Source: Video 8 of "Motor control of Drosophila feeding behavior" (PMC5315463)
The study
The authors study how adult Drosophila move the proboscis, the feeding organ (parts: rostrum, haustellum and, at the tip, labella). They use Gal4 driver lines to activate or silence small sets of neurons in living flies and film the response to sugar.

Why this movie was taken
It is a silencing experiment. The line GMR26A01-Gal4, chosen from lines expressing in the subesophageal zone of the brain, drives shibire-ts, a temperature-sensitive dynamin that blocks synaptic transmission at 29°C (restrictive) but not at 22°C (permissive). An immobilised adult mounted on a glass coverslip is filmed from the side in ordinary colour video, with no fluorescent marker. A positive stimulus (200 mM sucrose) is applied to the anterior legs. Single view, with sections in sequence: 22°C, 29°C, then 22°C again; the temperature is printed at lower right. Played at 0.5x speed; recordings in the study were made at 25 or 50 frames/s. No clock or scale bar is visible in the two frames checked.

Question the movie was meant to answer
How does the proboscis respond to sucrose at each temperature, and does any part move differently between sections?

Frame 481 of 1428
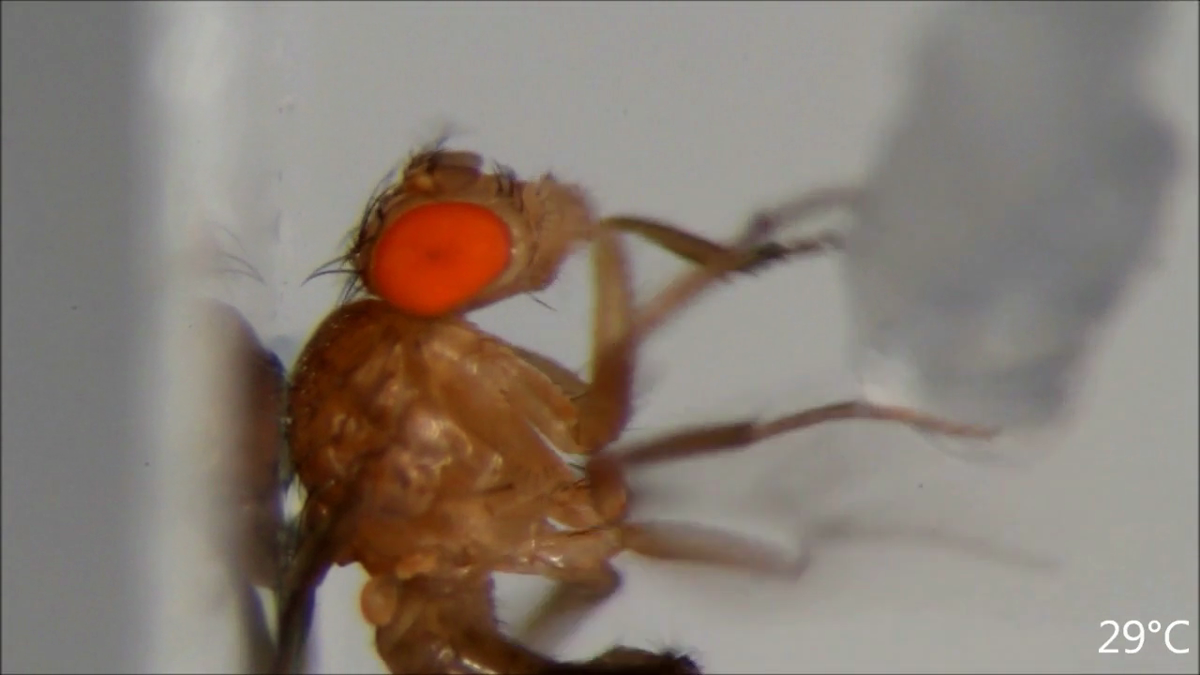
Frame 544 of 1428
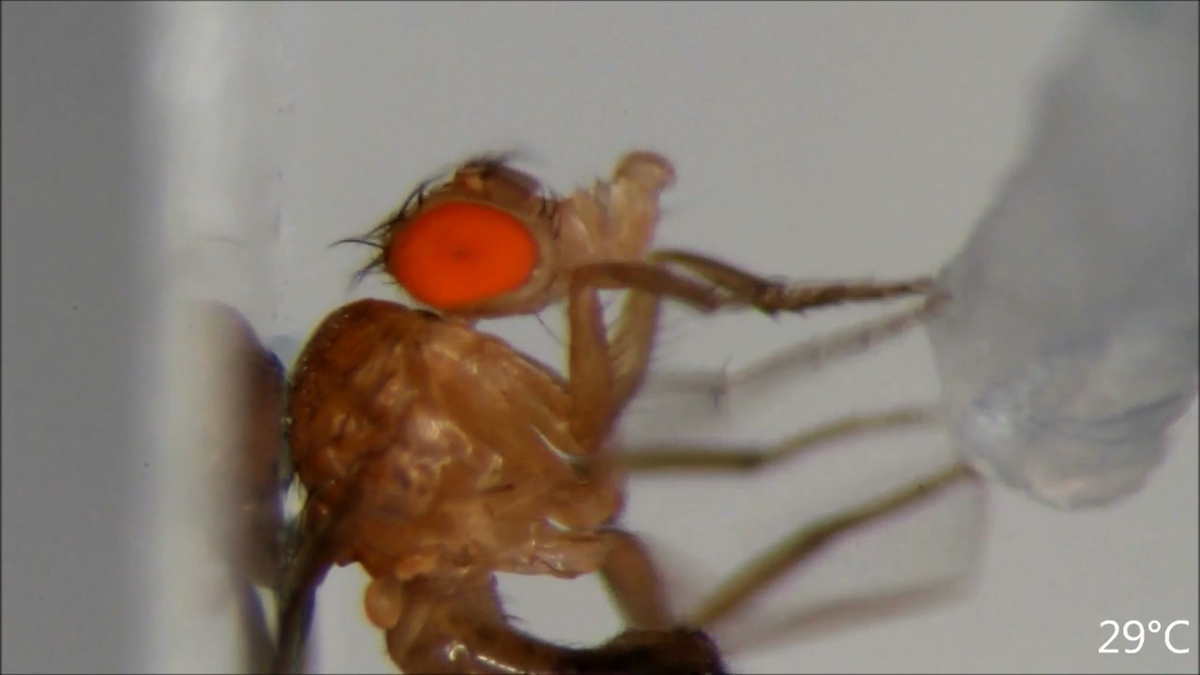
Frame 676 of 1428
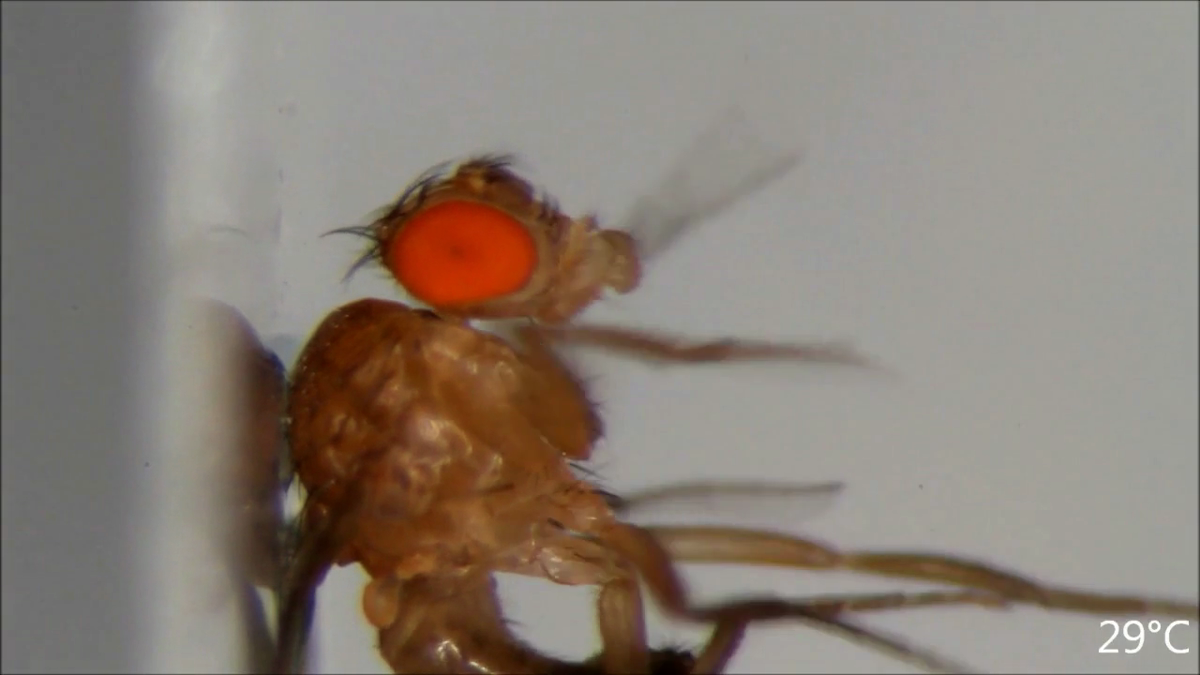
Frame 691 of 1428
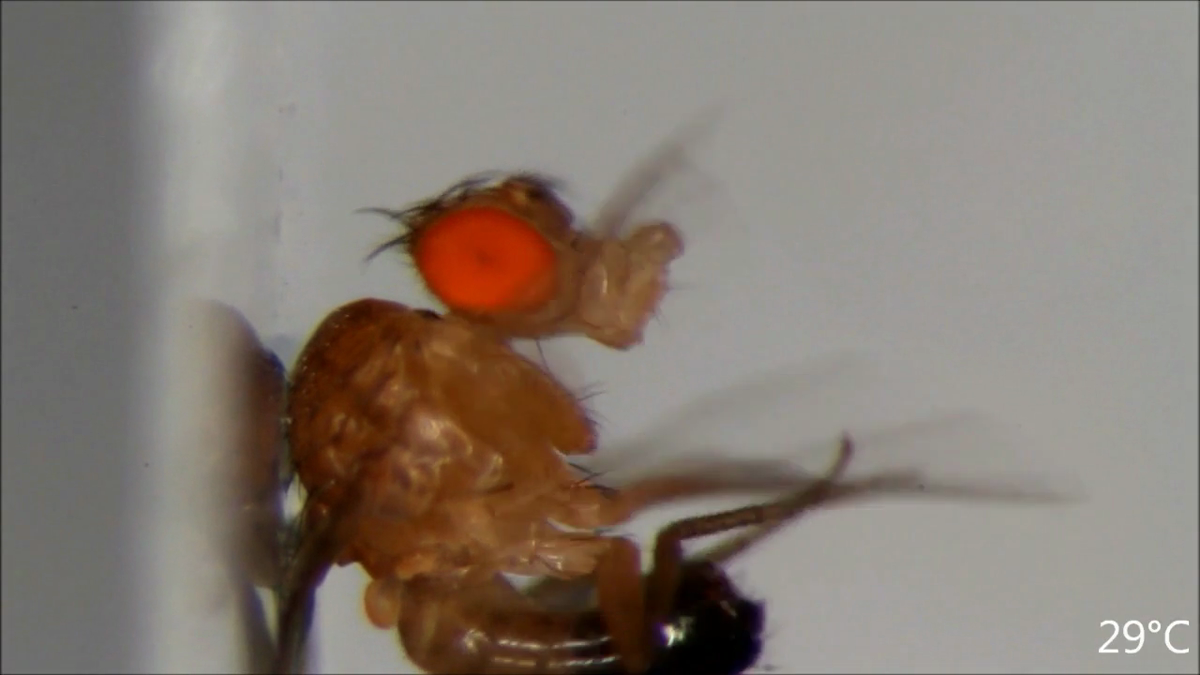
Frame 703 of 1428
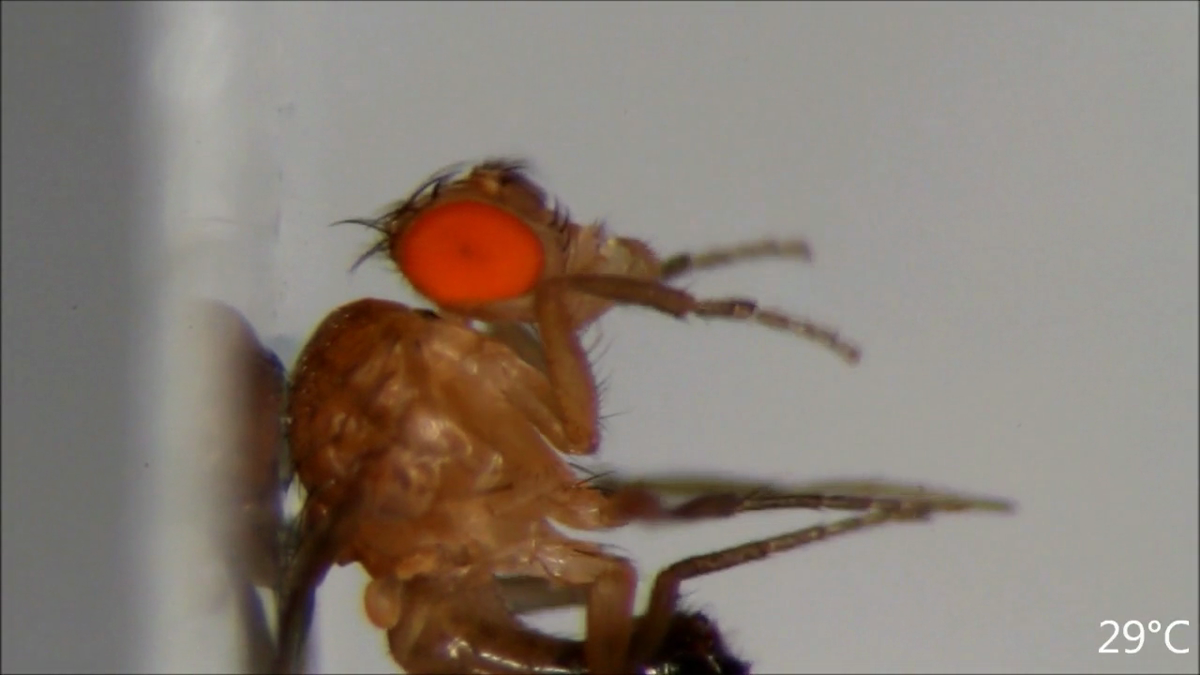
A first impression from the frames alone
The silenced fly loses one joint movement: the rostrum still swings out, but the haustellum does not open. Seen: with the foreleg tarsi on the source (512, 544, 550, 588, 626, 664), the rostrum is out while the haustellum doubles back against it. The same corner is clear with no leg beneath it at 691, 727 and 895. At 22°C the joint opens in the same animal (208, 246, 284; again 1159, 1235). Inference: GMR26A01 output is needed for haustellum extension but not for sugar detection, rostrum drive or leg movement. Loss and return within one fly argues against injury. The movie cannot show whether the silenced cells are the haustellum motor neurons or supply their input.

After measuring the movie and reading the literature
Silenced fly cannot unfold its proboscis midsection
When a small group of brain cells is silenced by warming, a fly tasting sugar still pushes out the base of its proboscis but leaves the middle segment folded; the movement returns on cooling, as the source paper already reports.

What this movie cannot test comes first: it holds one fly, no genotype control, and no restriction to single cell types. The paper's one restricted-silencing test was negative (0/12).

The observation is right, and it is what the movie was published to show. At 22°C the fly lifts its rostrum and then, within a few decoded frames, unfolds the haustellum to a nearly straight proboscis, many times over. At 29°C, on the sucrose wick and after it is withdrawn, the rostrum makes repeated strokes but the haustellum stays doubled up. A straight proboscis appears in 0 of 226 decoded 29°C frames, though legs hide the joint in some. Back at 22°C it unfolds again. Hand-read joint angles have medians of 171° before (n=5), 64° during (n=8) and 160° after (n=6), with eye width constant. The fold is clear with no leg beneath it.

Three measurements qualify this. The haustellum opens to about 75-80° in the widest 29°C frames. Recovery mixes open and half-open frames (92-173°). The visible rostrum was shorter at 29°C, so its drive is present but not shown to be full.

Heat alone does not do this: with the same effector at 29°C, the 81B12 fly opens its haustellum fully and the 18B07 fly swings it out without lifting the rostrum. Heating the 26A01>TrpA1 fly has the converse effect.

The source paper states the finding, shows what look like stills of this fly in Figure 6B, and counts 24/25 silenced flies against 0/10, 0/12 and 0/10 controls. It finds stimulus-to-rostrum time unchanged and uses the result to argue against a chain reflex. Its exclusion rule removes flies that fail to recover.

The reader was also right that the movie cannot say which cells matter. The paper credits MN2 and muscle 2-1. The driver labels 8-10 SEZ neurons; the restricted-silencing negative may reflect the weakened MN2 expression the authors report. A unilateral Chrimson result supports MN2. McKellar et al. 2020 assign haustellum extension to mn4 and list mn2D as a rostrum retractor with no silencing phenotype. The cell is contested in print, and this movie does not resolve it.

Verdict: real, supported, and already in the source paper; nothing observed is new. Low interest.

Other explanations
1. Heat alone or damage. For: flies were stimulated repeatedly at 29°C. Against: same-temperature movies open the joint, genetic controls 0/10, 0/12, 0/10, recovery on film. About 2%.

2. Fatigue or a weak sucrose response at 29°C. For: shorter visible rostrum at 29°C. Against: repeated strokes on the wick and after it; stimulus-to-rostrum time unchanged. About 3%.

3. Mechanical result of incomplete rostrum lifting. For: shorter rostrum; McKellar suggests this route for mn9. Against: in Video 5 the haustellum swings out with the rostrum not lifted. About 5%, possibly a contributor.

4. Legs pushing it shut or hiding it. Against: folded with no leg beneath at 691, 763, 895, 913. About 1%.

5. Openings in undecoded frames. Against: 22°C openings usually span several decoded frames; none in 226 at 29°C. About 1%.

6. Which cell in the line: MN2 or another neuron. Open; untested here.

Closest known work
PMC5315463 (source; opened): the same result in the same video. It assigns haustellum extension to MN2 and muscle 2-1. Nothing in the observation is left as new.

PMC7316511 (McKellar et al. 2020; opened): same joint phenotype, different cell. Silencing mn4 with tetanus toxin 'virtually abolished' haustellum extension and activating it elicited extension. Table 3 lists mn2D (the source's 2-1) as a rostrum retractor with no silencing phenotype (redundancy expected), and the text says its interpretations differ from Schwarz 2017. It also notes that forced movement of one part may make the fly move another. A search of its text for GMR26A01 returned no passage, so I found no re-test of this line.

PMC9292995 (abstract only): upstream taste-to-proboscis circuit; not this joint specifically.

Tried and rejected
Automatic colour segmentation of the proboscis failed: my colour thresholds missed most of the cuticle and part of the eye. Replaced by hand landmarks with a jitter test and contact sheets of the whole 29°C section. Magnification change and repeated frames: rejected. Leg occlusion: rejected. Heat alone: rejected.

